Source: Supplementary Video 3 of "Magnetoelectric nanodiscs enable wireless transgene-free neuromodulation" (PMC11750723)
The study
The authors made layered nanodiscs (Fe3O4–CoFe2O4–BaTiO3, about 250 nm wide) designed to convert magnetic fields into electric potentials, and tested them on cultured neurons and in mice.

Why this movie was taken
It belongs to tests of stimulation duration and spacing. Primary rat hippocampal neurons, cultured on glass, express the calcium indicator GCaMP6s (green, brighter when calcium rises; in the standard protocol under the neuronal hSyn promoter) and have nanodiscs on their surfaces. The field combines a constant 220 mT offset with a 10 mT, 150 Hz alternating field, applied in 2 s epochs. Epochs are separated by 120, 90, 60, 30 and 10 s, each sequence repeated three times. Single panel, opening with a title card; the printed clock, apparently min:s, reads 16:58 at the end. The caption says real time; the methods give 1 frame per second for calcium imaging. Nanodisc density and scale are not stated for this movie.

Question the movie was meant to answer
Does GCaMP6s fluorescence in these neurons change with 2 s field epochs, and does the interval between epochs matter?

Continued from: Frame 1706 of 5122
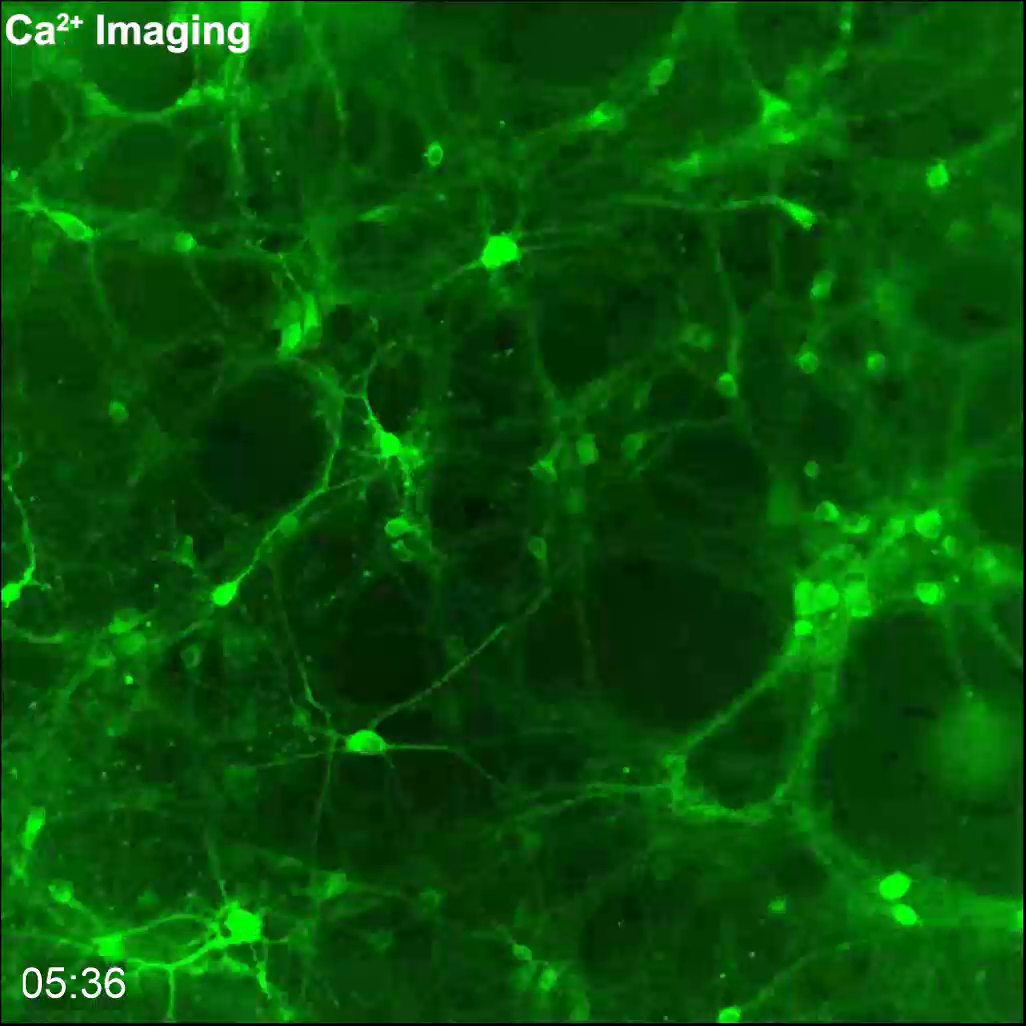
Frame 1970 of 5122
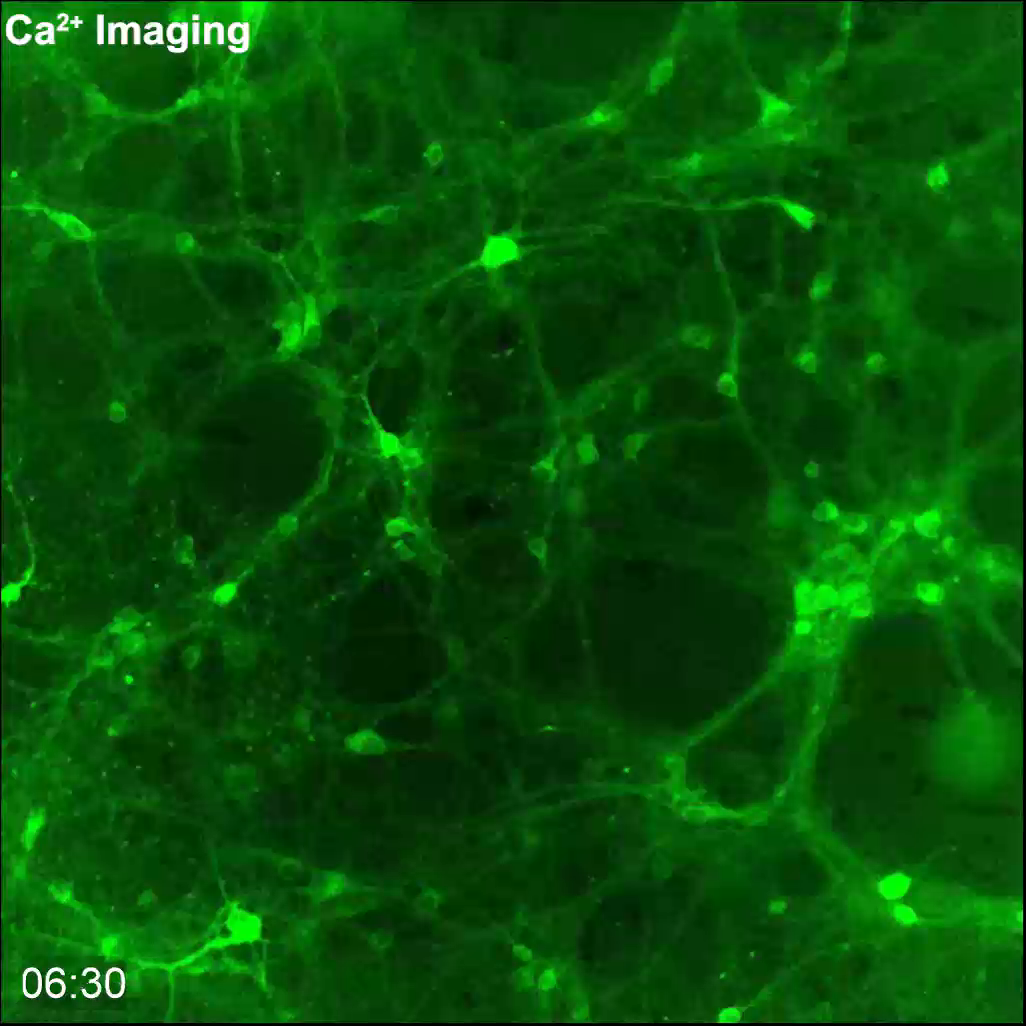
The network runs through a series of spontaneous bursts, and the dense cluster takes part in them. GCaMP6s surges across the left-side arbors, the cluster and its lower processes at 05:38, at 05:56 with strong activity persisting to 05:59, and at 06:10, with a smaller rise near 06:05. The whole field rises roughly 18%, 22% and 13% at the three main peaks, and the lower-left, left-margin and left-of-centre neurons are prominent each time. Gaps of 11 to 18 s suggest that recurrent excitation rebuilds quickly, with each burst probably ended by synaptic depression or afterhyperpolarisation.

By contrast, the neuron with long, thin dendrites, lit throughout its arbor at 05:36, clears by 05:45 and stays quiet, as expected if it belongs to a separate subcircuit.

No frame in this interval marks the field ON, so this firing appears spontaneous. From about 06:27 the subgroup is rising once more, with the cluster's lower processes moderately lit, and at 06:30 its calcium is still high. Those cells would be poor evidence for an epoch starting now; recruitment of the wider network would be more telling.

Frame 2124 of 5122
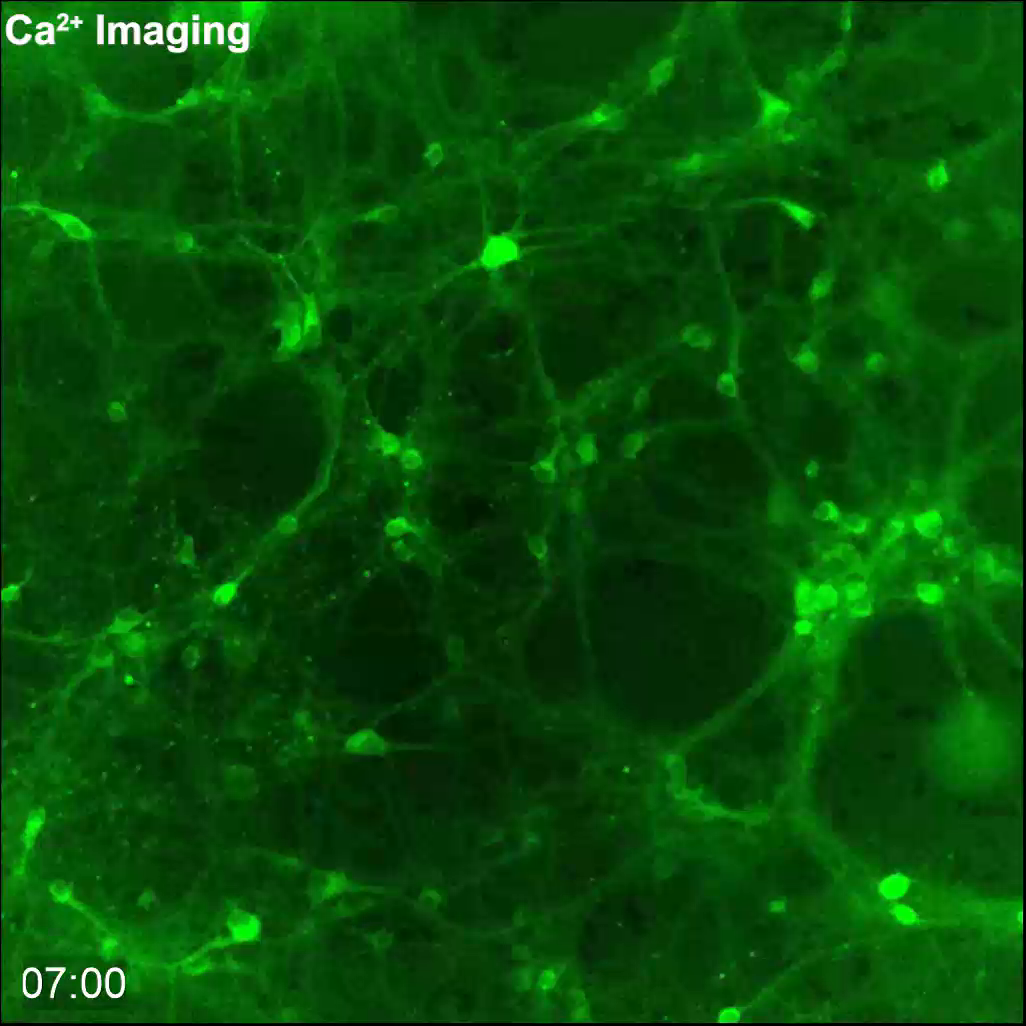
The network fires a broad burst with the fourth epoch, then mostly rests. At 06:32, about 119 s after the third ON, the field is marked ON and GCaMP6s fills the upper-left and left-side arbors, the soma beside the pair, the dense cluster and its lower processes, about 24% above rest. The subgroup was already active at 06:28–06:30, but the upper-left soma and the wider arbors light only now, so the field may have turned local firing into a network burst. A spontaneous spread remains possible.

Dendritic calcium falls by 06:33–06:35; the lower-left neuron decays more slowly, through 06:44, perhaps from a larger load.

At 06:50 the elongated neuron of the 05:30 pair lights along its long dendrite while the subgroup stays quiet, and at 06:51 a large neuron in the upper-left corner fills its arbor. Both clear by 06:55, suggesting a circuit that can fire independently.

At 06:57 the lower-left, left-margin and left-of-centre neurons fire a small burst with a mild rise in the cluster and its processes. By 07:00 they are clearing calcium, so the burst did not grow.

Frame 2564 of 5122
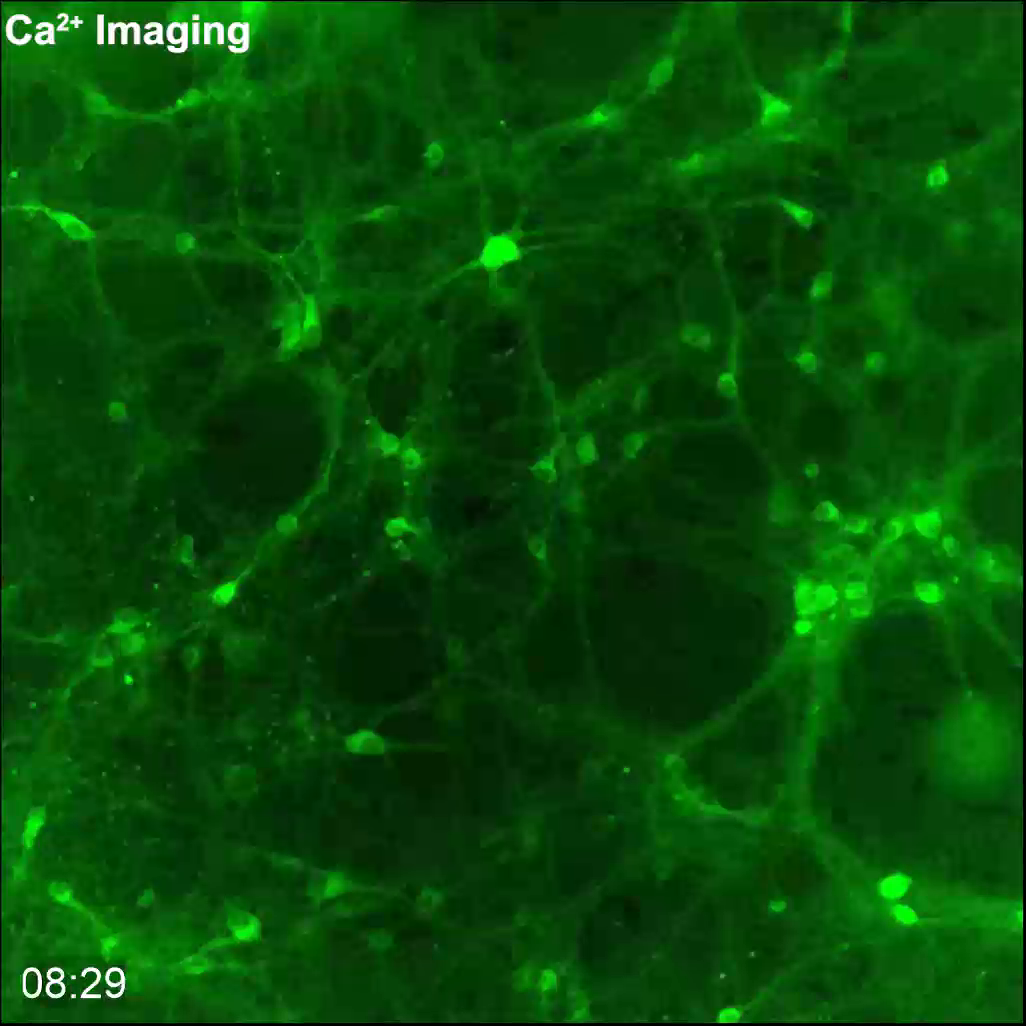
The network stays quiet and does not respond to the fifth epoch. Calcium from the 06:57 burst is pumped out of the lower-left and left-margin neurons within about 15 s, and no further network burst occurs through 08:29. One local exception is a tangle of thin, beaded processes left of centre, which brightens at 07:27–07:31 and again at 07:42–07:48 while nearby somata remain at baseline. The neuron with long, thin dendrites also rises briefly near 07:15. Such patterns suggest single cells firing, or calcium entering neurites, without recruiting neighbours.

The field is marked ON at 08:07–08:09, about 95 s after the fourth epoch, the first at the shorter spacing. GCaMP6s does not rise across the network; only one small neuron below the centre and its thin ascending process light at 08:09, and that cell has also fired alone without the field.

The network had rested for about 70 s, longer than the roughly 50 s of quiet before the second response, so lingering synaptic depression is an unlikely reason for the failure. Spontaneous fluctuations in excitability could be one, though nothing here reports them.

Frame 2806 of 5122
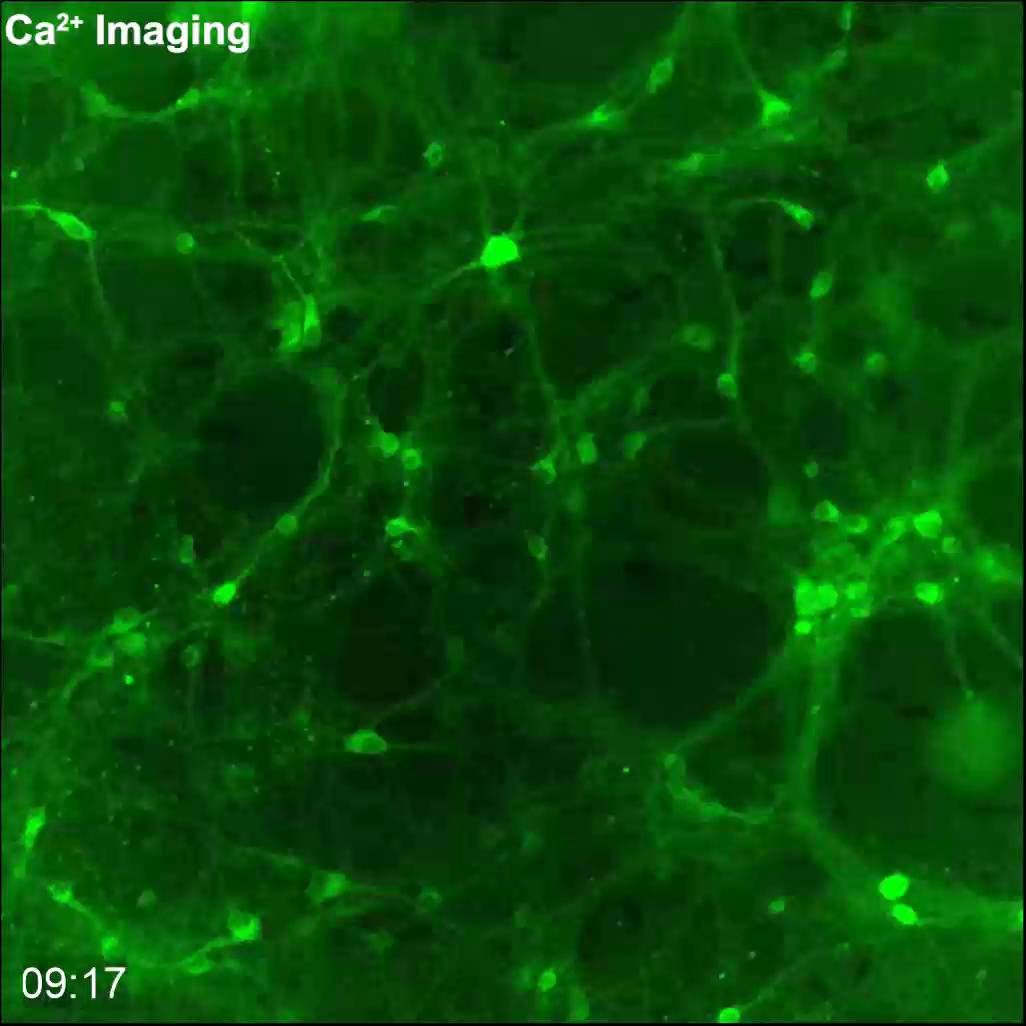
The network fires a broad spontaneous burst about 23 s after the unanswered epoch. Starting at 08:30 and peaking at 08:32, GCaMP6s fills the lower-left, left-margin and left-of-centre neurons, the upper-left arbors, the soma beside the pair and a neuron toward the upper right, and the dense cluster with its lower processes joins. The whole field rises about 19%. The same core took part in the 03:03 and 05:20 bursts, which suggests a stable, recurrently connected circuit whose boundary varies from burst to burst.

Dendrites dim by 08:36, when mainly somata remain bright, and most calcium is cleared by 08:45. The beaded processes left of centre flicker again near 08:40 by themselves. No further burst appears to 09:17.

With no ON mark here and such a long delay after 08:07–08:09, a field-driven response is unlikely. The burst also shows that the network was able to fire at full scale soon after it had ignored the field, so its silence at 08:07 was not simple exhaustion.

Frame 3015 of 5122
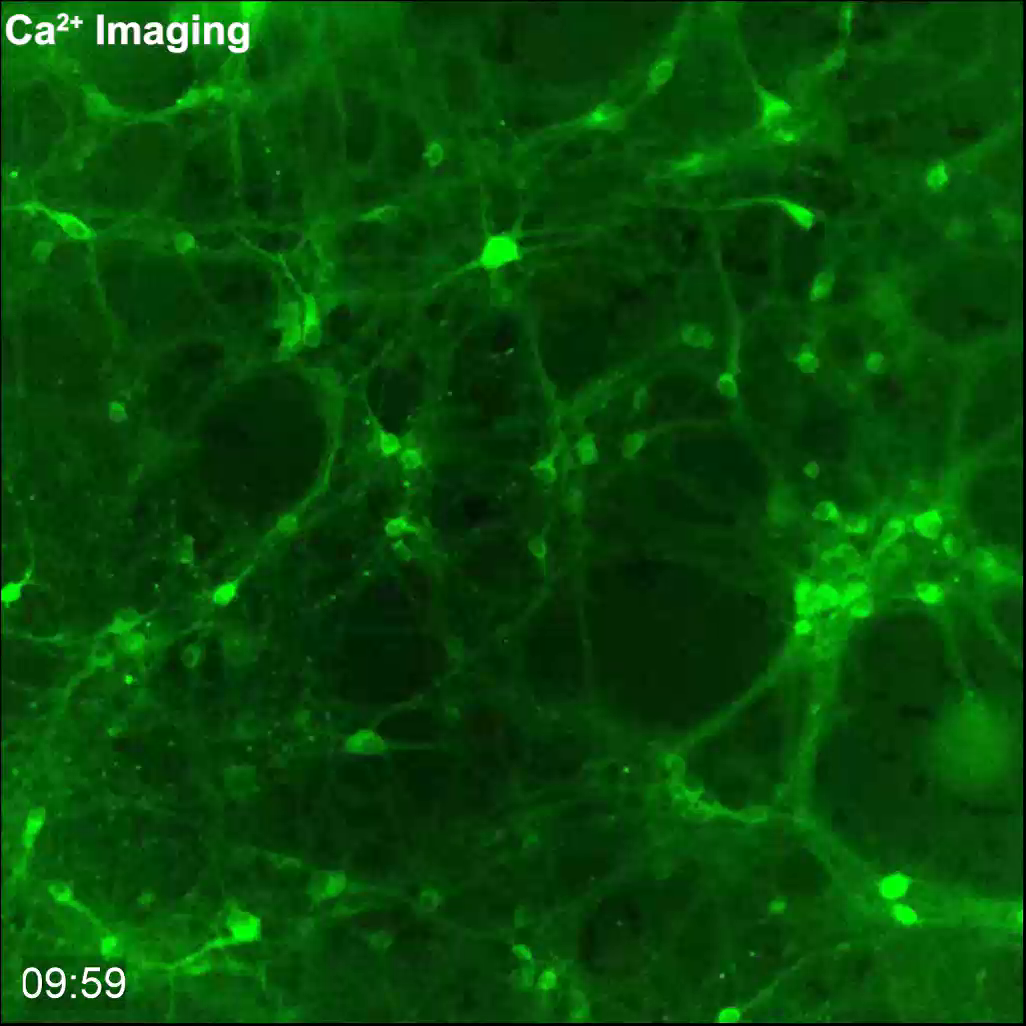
The network bursts on its own, ignores the sixth epoch, and then part of it fires again. At 09:19 GCaMP6s rises in the lower-left, left-margin and left-of-centre neurons, and by 09:21 it fills the upper-left arbors, the soma beside the pair, the dense cluster and its lower processes, about 24% above rest. This order again fits a core recruiting followers within about 2 s through recurrent synapses. Calcium is near baseline by 09:30.

The field is marked ON at 09:41–09:42, and no cell brightens then or in the following 10 s. The network had burst only about 20 s earlier, so residual synaptic depression is a possible reason; in other cortical cultures, evoked responses lengthen with the time since the last burst [PMC3240185]. The failure at 08:07, after much longer rest, argues that this is not the whole explanation.

From 09:53 to 09:57 the left-margin, lower-left and left-of-centre neurons fire with the cluster and its processes, a restricted burst of about 8%, and by 09:59 their calcium is falling. Coming some 12 s after ON, it is probably spontaneous.

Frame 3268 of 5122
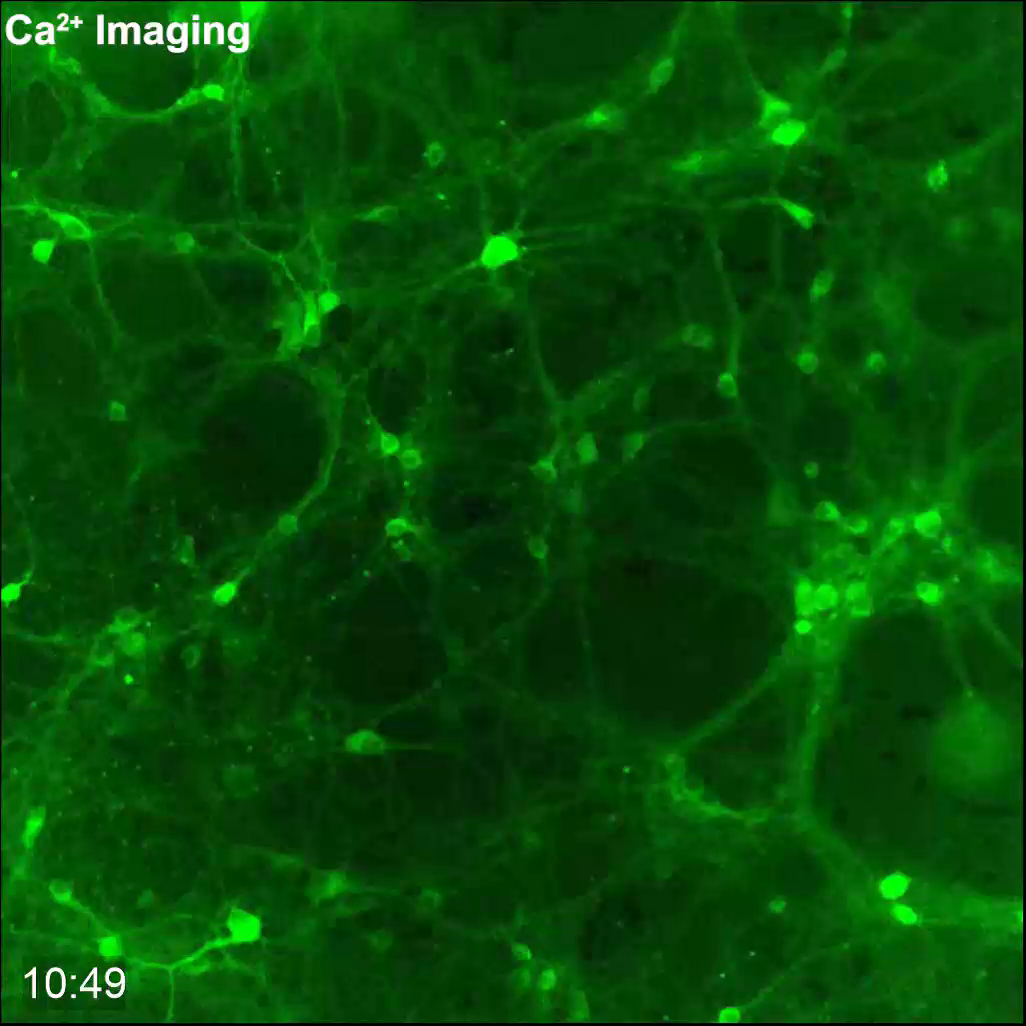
The network rests for about half a minute, then fires two separate bursts in quick succession, the second much broader. The left-margin neuron has faded by 10:08 and the network stays quiet through 10:36. At 10:38 GCaMP6s rises in the left-margin and lower-left neurons, the left-of-centre neuron with its process, and the dense cluster with its lower processes, about 9% across the field, while the upper-left soma stays near baseline. These cells are dimming by 10:40–10:42.

At 10:44–10:45 the whole set reignites, now with the upper-left arbors, the soma beside the pair and neurons at the upper right, reaching about 21%. By 10:49 only somata and a few dendrites are still clearing calcium. The first burst evidently did not exhaust the circuit. Residual calcium and facilitated release from it could have helped the second to spread, although the movie reports no synaptic release.

No ON mark appears, and the last epoch was about a minute earlier, so both bursts are probably spontaneous.

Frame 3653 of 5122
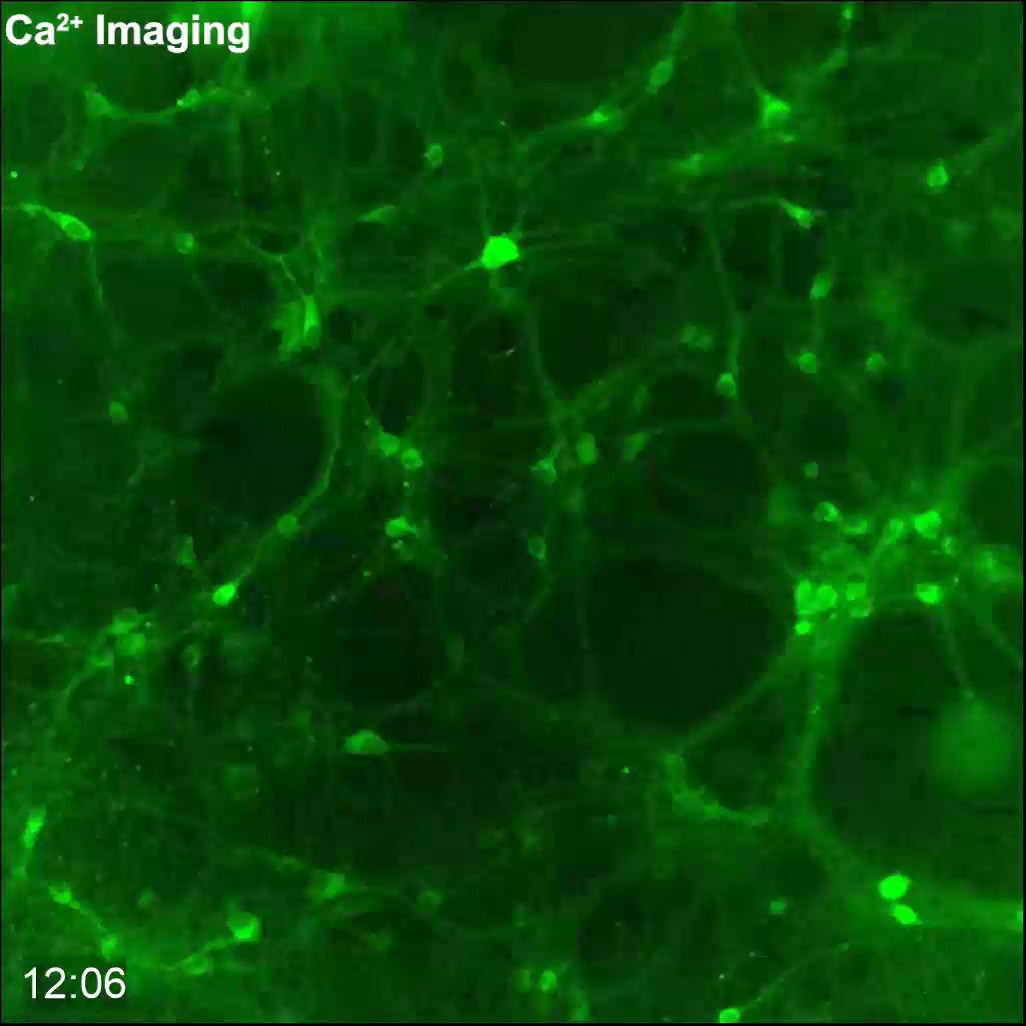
The network clears its calcium, ignores the seventh epoch and later fires two restricted spontaneous bursts. By 11:02 the lower-left and left-margin neurons, the upper-left soma and the soma beside the pair are at baseline. At 11:12 the field is marked ON, and no cell brightens then or by 11:14. This is the third epoch at about 90 s spacing without a network response. The network had been quiet for about 25 s, and broad bursts have followed rests of similar length, so exhaustion is not a sufficient explanation.

At 11:45, and again at 11:54, GCaMP6s fills the lower-left and left-margin neurons and the small left-of-centre neuron with its arbor, and the dense cluster and the long processes below it brighten. The whole field rises only 5–7%, and the upper-left soma and the soma beside the pair barely change. The core can therefore fire without recruiting those followers, probably because synaptic drive falls short of their threshold. By 12:06 the calcium is cleared. Both bursts come more than 30 s after ON and are probably spontaneous.

